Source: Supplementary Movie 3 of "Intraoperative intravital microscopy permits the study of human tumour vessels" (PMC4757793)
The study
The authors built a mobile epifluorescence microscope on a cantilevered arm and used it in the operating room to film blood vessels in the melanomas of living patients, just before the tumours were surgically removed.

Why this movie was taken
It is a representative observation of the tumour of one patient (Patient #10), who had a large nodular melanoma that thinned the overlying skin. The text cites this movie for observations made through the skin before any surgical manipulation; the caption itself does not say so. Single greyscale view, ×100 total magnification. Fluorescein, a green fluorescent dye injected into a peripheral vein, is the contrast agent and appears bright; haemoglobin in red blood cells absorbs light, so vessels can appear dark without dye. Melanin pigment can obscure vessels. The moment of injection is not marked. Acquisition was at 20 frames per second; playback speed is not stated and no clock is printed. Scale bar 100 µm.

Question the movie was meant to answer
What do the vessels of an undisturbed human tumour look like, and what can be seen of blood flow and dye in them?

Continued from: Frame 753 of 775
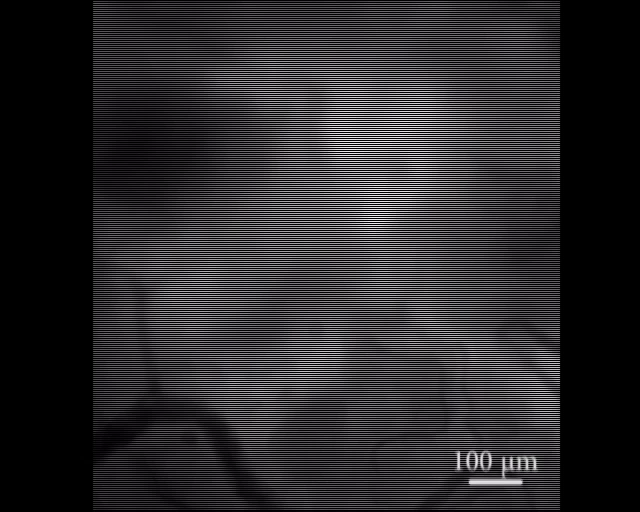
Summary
This nodular melanoma lies beneath thinned skin and is served by a layered network of vessels. Their red cells absorb light, so they stand out dark against brighter tissue. Times assume 20 frames per second; on that basis the footage lasts about 38 s and then goes black. A timer in the companion Movie 4 implies playback at 25 frames per second, which would shorten all times by a fifth. From 0 to 20 s, a winding vessel 40–50 µm wide is visible with a forking branch, a zigzag side capillary and, from about 11 s, a stepped vessel beside a very dark patch. From about 21 s, and most fully at 35 s, deeper focus reveals a narrower companion, a branch just over 10 µm wide, a hooked vessel and an apparent crossing or junction. Throughout, the tissue moves in depth about once a second, like a heartbeat, over slower sideways swings and drifts. No vessel clearly changes calibre or red-cell filling, and no dye front appears. Brief brightenings near 10 s and the dimming at about 20 s are imaging effects.

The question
The movie answers this partly. It shows structure well: frames 653–747, especially 707, reveal smooth-edged, red-cell-filled vessels from just over 10 to 50 µm wide, with tortuous fine branches stepping abruptly into a much wider trunk. That suits disordered tumour vasculature, but displaced or sun-damaged skin vessels could look similar, and there is no normal skin for comparison. Flow is not shown: I could not resolve moving red cells or their direction, and tissue motion would mask them. Dark filling alone does not settle it, since the authors label a dark, winding vessel in Movie 4 non-functional and others functional. Dye is also unresolved. The lumens stay darker than their surroundings from first to last, whereas in Movie 1 vessels turn brilliantly bright, and in a related protocol fluorescein outlines vessels almost at once (PMC7584984). Probably no bolus arrived during this clip; the bright tissue could be autofluorescence, scattered light or earlier leaked fluorescein.

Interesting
The companion arches towards the oblique vessel where the main vessel passes (frame 707). It could be an arteriole–venule pair crossing, or a junction forming a shunt that bypasses capillaries. I am confident of the contact in projection, not of a connection. Optical sectioning, timed dye arrival and smooth-muscle actin staining of the excised tumour could decide.

The zigzag capillary keeps its bends through motion and refocusing (frames 91–741). Lasting tortuosity could reflect VEGF-driven growth, compression or old skin damage. I am fairly sure of the shape, unsure of the cause. Adjacent skin could be imaged, and excised tissue stained for endothelium, pericytes and VEGF.

The vessel layer rises and plunges about every 20 frames from start to finish, roughly 60 per minute at 20 frames per second or 77 at 25. So regular a rhythm favours a transmitted arterial pulse, so pulsing in feeding vessels might be measurable, but handling tremor remains possible. Slower swings recur about every 100 frames and may be breathing, less certainly. A synchronised ECG and breathing trace, with an independently stabilised objective, would test both.

